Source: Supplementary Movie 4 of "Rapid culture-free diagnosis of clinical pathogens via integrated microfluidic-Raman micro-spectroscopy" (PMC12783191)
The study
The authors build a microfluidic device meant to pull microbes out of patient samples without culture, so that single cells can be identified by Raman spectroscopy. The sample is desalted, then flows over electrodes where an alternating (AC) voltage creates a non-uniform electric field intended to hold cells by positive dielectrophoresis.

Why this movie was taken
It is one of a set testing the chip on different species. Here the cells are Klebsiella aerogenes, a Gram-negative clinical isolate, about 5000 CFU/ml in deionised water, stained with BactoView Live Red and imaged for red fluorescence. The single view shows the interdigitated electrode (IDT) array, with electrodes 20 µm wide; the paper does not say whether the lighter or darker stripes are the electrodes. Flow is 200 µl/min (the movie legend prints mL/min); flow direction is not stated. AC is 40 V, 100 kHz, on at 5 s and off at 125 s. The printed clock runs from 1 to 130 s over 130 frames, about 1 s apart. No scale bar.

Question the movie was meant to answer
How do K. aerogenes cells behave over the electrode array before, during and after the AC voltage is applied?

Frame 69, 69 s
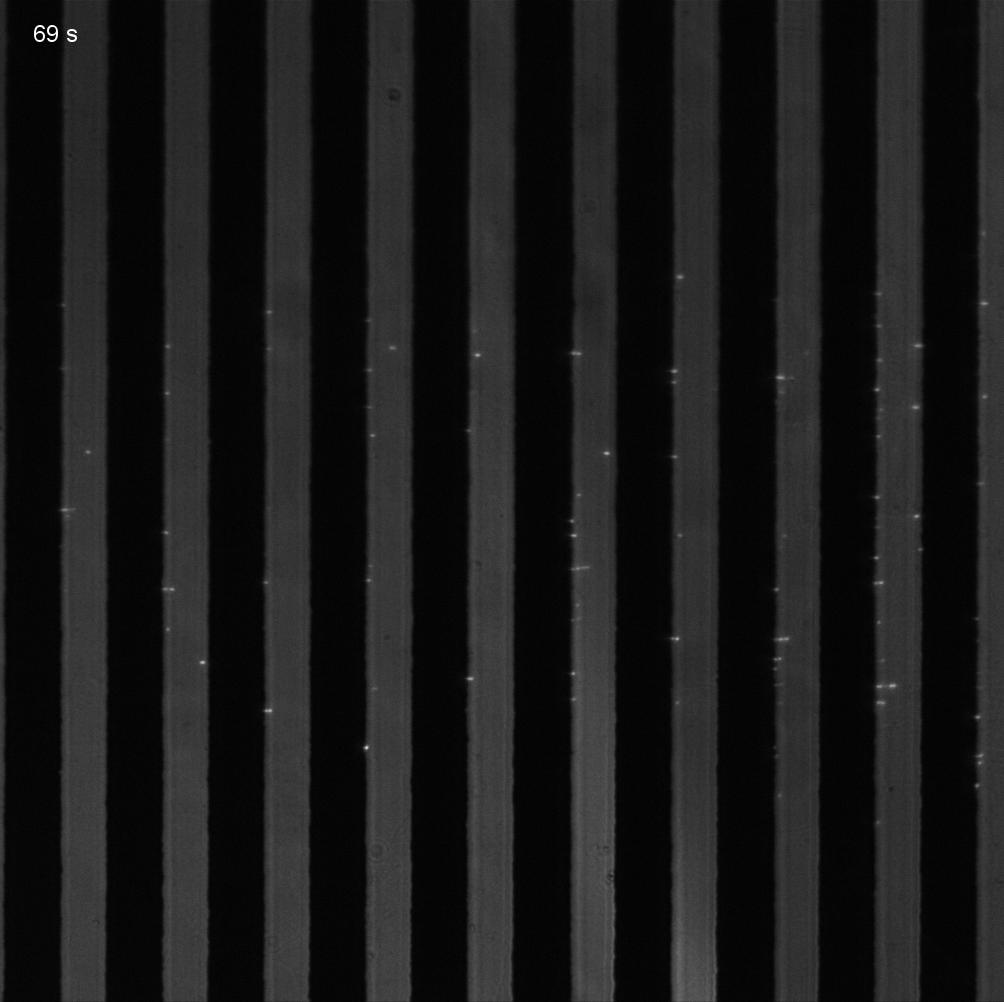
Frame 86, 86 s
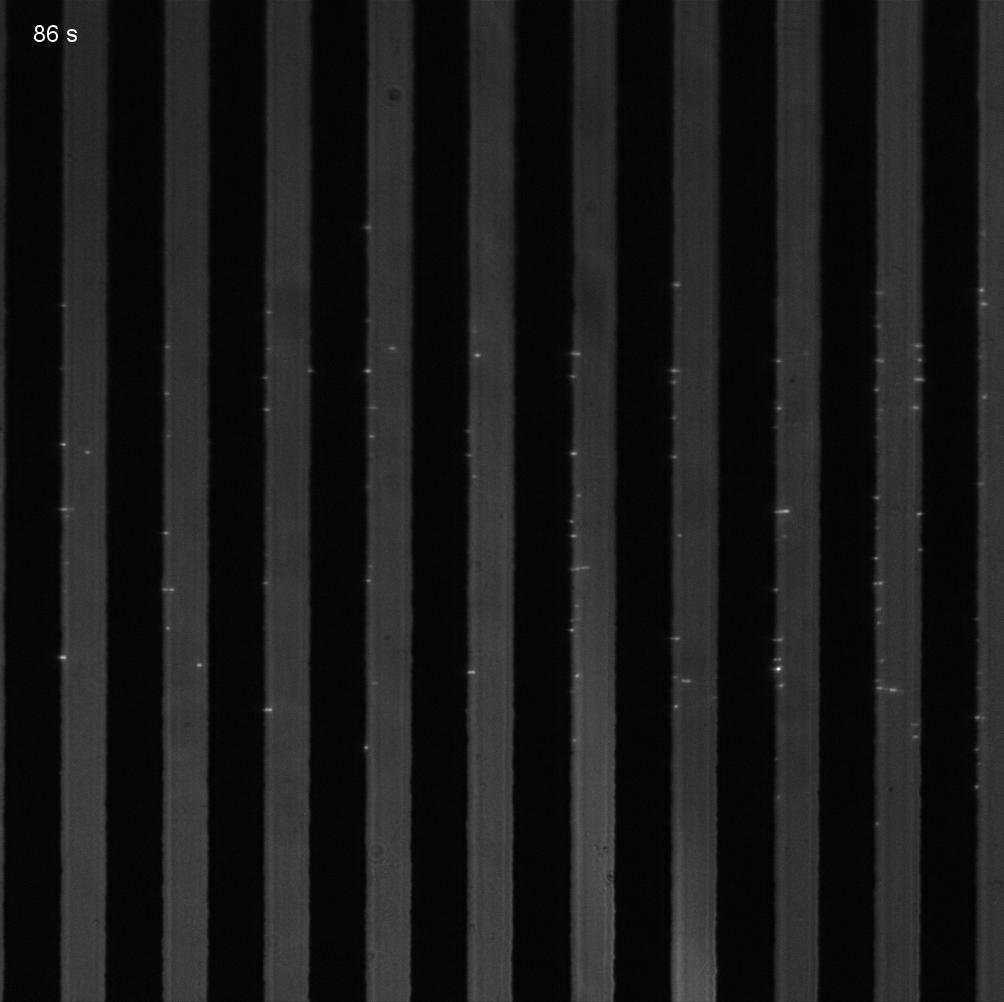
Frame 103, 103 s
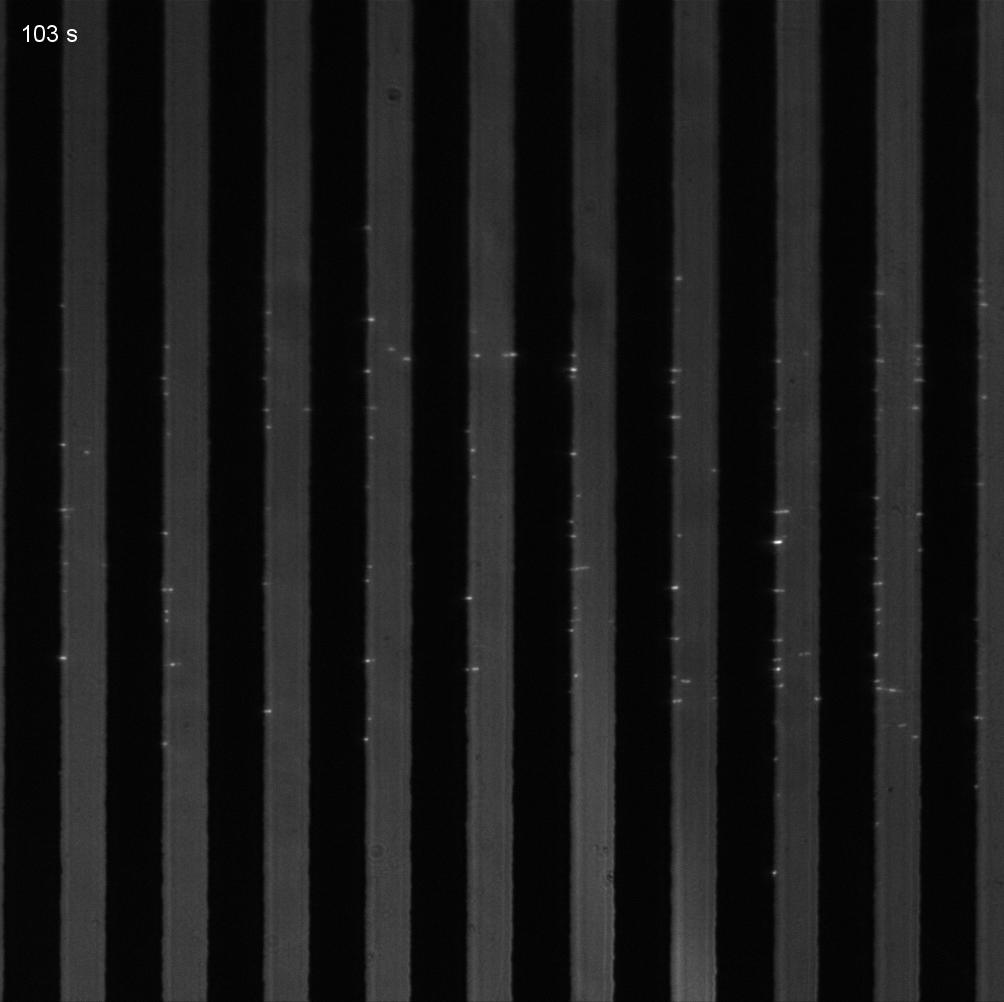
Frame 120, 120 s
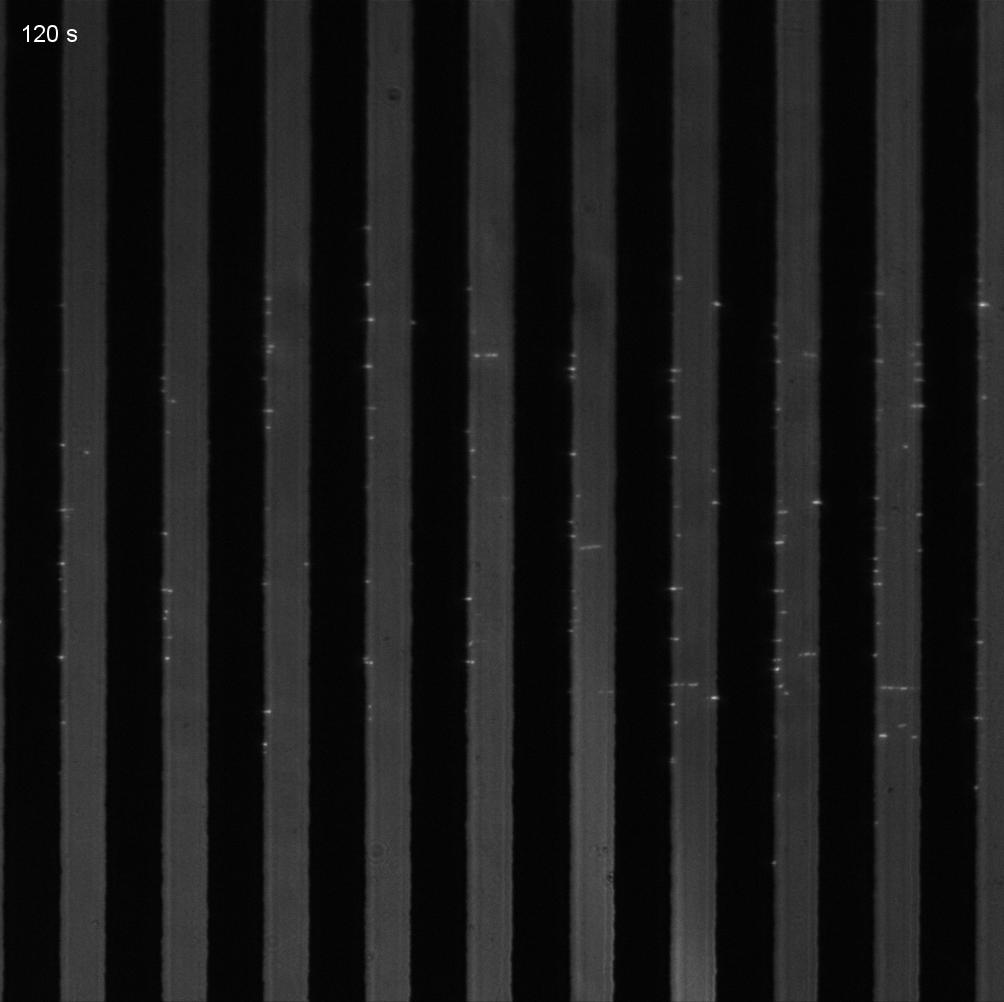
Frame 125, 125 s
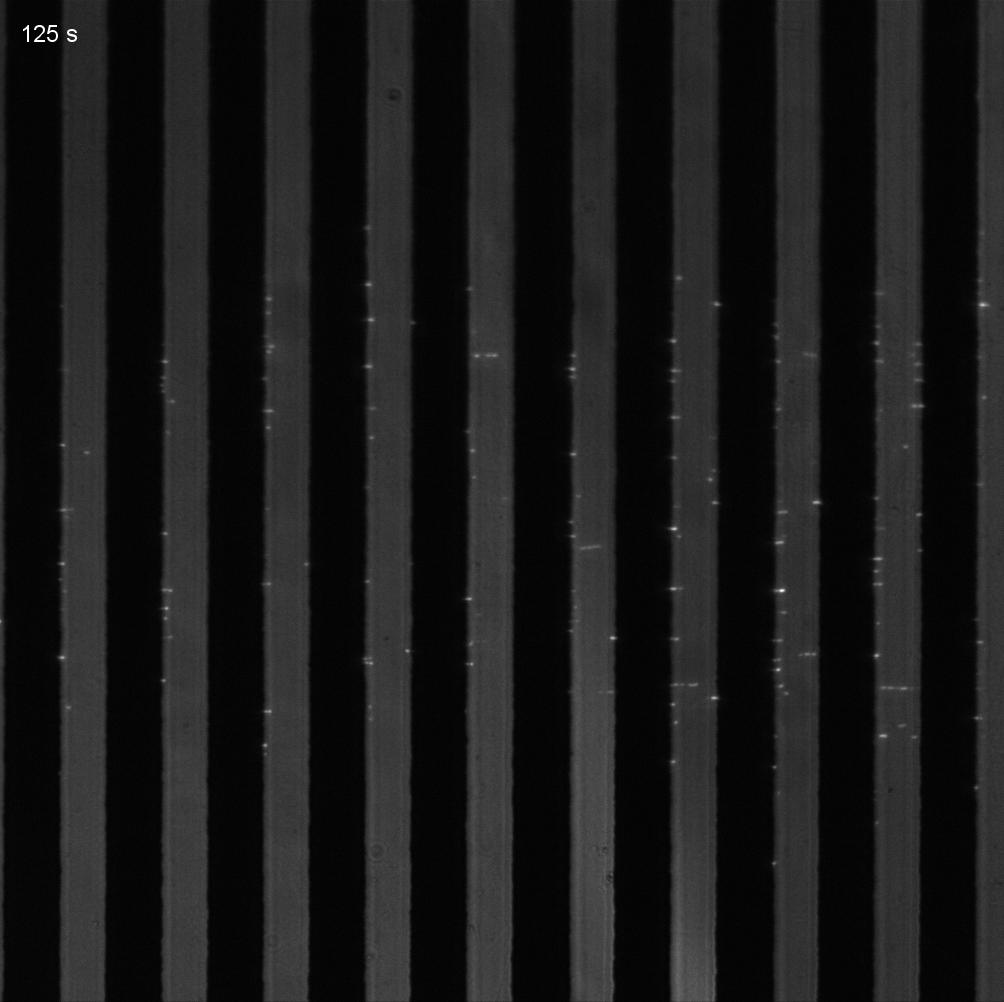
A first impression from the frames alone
Cells assemble into rows across the lighter stripes, probably dipole chains. Seen: short bodies at the borders gain aligned neighbours. By 111-125 s, rows of two or three segments lie perpendicular to the stripe edges, and one nearly spans its stripe. All rows are gone at 126 s. Established: polarised particles attract end to end along an electric field. Inference: captured cells act as new trapping sites that extend capture away from the electrode edge. That would raise capacity but place several cells together where single-cell Raman needs them apart. Segments look separated by gaps, so contact is not proven.

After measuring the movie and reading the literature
Some trapped bacteria line up in short rows
Of 145 bright spots held just before switch-off, 19 sat in eight short rows across the lighter stripes, more than chance alignment usually gives; the likely but untested cause is the long-known end-to-end attraction of particles polarised by an electric field, and the rows vanish when the field is turned off.

Some trapped K. aerogenes form short rows across the lighter stripes. The simplest test does not show it: same-stripe pairs 8-30 px apart number 6 against 4.84 by chance (p=0.37). Linked rows do. At 124 s, 19 of 145 bright maxima lie in eight rows, against a chance mean of 3.1 and a largest chance value of 8; three rows have three members, against a mean of 0.2 and a largest of 2. Of 17 maxima on stripe faces, 11 have a row neighbour, against 3.9. The longest row spans about 8 um of a 17 um stripe.

Three of five other movies agree: K. pneumoniae (24 rows against 10.5), K. oxytoca (11 against 2.8) and C. albicans (6 against 1.3). At 12-30 px spacing only K. pneumoniae stays significant. S. capitis and E. coli have no such pairs.

What causes the rows is inferred. In Fig. 4d and S5b dark fingers match the bus bars and light fingers the open channel, so the lighter stripes are probably gaps, although a Fig. 4a panel looks reversed. Rows would then follow the gap field, along which polarised cells attract end to end. Three followed rows grew in steps, with earlier members shifting. Twelve of 180 additions joined an existing row, against 4.4 at offset positions; 168 did not. I put ordinary pearl chaining at about 75%. No voltage or density series exists here, and contact is unresolved. Shared streamlines remain a possible contributor: neighbouring stripes align weakly in two Klebsiella movies and clearly in K. oxytoca (20 against 10.9, p=0.009). The bar at y=548 jumped as a unit and may be one long cell.

The wider claim, that chains extend capture and raise capacity, is untested. The Raman worry is also untested, and weakened because cells are released and dried first.

The paper describes accumulation at electrode edges and I found no mention of chains, but Fig. S4 prints rows. I did not open Figs 2, S3 or S17. The effect is known: gap-spanning chains under cross-flow (PMC6187656) and cell chains with a density threshold (PMC4094478). Only the organism and dilute-flow setting remain. Two loose ends: K. pneumoniae row pairs leap from 12 to 56 in one frame, cause unknown, and three Kpn panels of Fig. S4 look, by eye, like the Kox ones.

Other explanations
(a) Arrivals on shared narrow streamlines, about 12% as main cause: flow and presumed gap field are both across the stripes. It predicts alignment between neighbouring stripes. Adjacent-stripe same-y pairs: main 30 vs 23.9 (p=0.14), K. pneumoniae 75 vs 64.3 (p=0.10), K. oxytoca 20 vs 10.9 (p=0.009, positive), C. albicans 0 vs 1.6, S. capitis 2 vs 1.6, E. coli 13 vs 15.4. Opposite-border pairs are not enriched in the four stained movies with rows: 3 vs 4.65, 15 vs 22.5, 1 vs 2.4, 0 vs 1.67. So it cannot carry most rows but may contribute, notably in K. oxytoca. (b) Filamentous or pre-joined cells, about 10%: the y=548 bar moves as a unit; rows 688, 685 and 654 grow in steps. (c) One long cell read as several maxima: a bias in all dx 5-16 px counts, and a reason to weigh the weak 12-30 px result; included in (b). (d) Brief disturbance of flow or field, or missing time, as trigger: K. pneumoniae row pairs go 12 to 56 between frames 99 and 100, the jitter control also rising 6.3 to 14.0, and 94 of 179 matched maxima move. Cause unknown. In the main movie frame 109 moves only 10 of 109. (e) Display, splice or focus artefact, about 1%: rows absent at frames 4 and 129; drift under 2 px corrected.

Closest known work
Nearest: PMC6187656 (opened). Beads form pearl chains lying across the gaps between parallel electrodes, and tumble over electrodes when flow is perpendicular to them. Same: gap geometry, orientation, cross-flow. Differs: 10 um beads, 20 MHz, chains carried along. PMC4094478 (opened): MDA-MB-231 cells near polynomial electrodes form long chains dominated by cell-cell dipole forces, with a density threshold. Differs: mammalian cells, static fluid, 1e5 cells/ml and above. PMC9230527 (abstract only): chain-like cell aggregates on comb electrodes. PMC7911595 (abstract only; a read was refused for lack of calls): bacteria in single file on an electrode rail. Left as new: only the setting, stained Klebsiella at dilute input in continuous flow; no opened paper covers bacteria of this kind.

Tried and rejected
Plain pair counts in the main movie were null (p=0.37 and 0.15). The first arrival test (32 vs 6.6 of 271) and neighbour-displacement test (36/49 near vs 40/374 far) are inflated, because a shifting body counts as an arrival; replaced by the intensity-gain test, which cut the main result to 12 vs 4.4 of 180. A whole-field disturbance as the origin of rows in this movie: matched bodies moved were 7/64, 6/83, 5/91 and 10/109 at frames 61, 74, 84 and 109, so not supported. Raman concern: the paper releases cells and dries them on a slide before Raman, so crowding on the trap need not carry over; not tested. A check returned nothing and was rerun as a check.

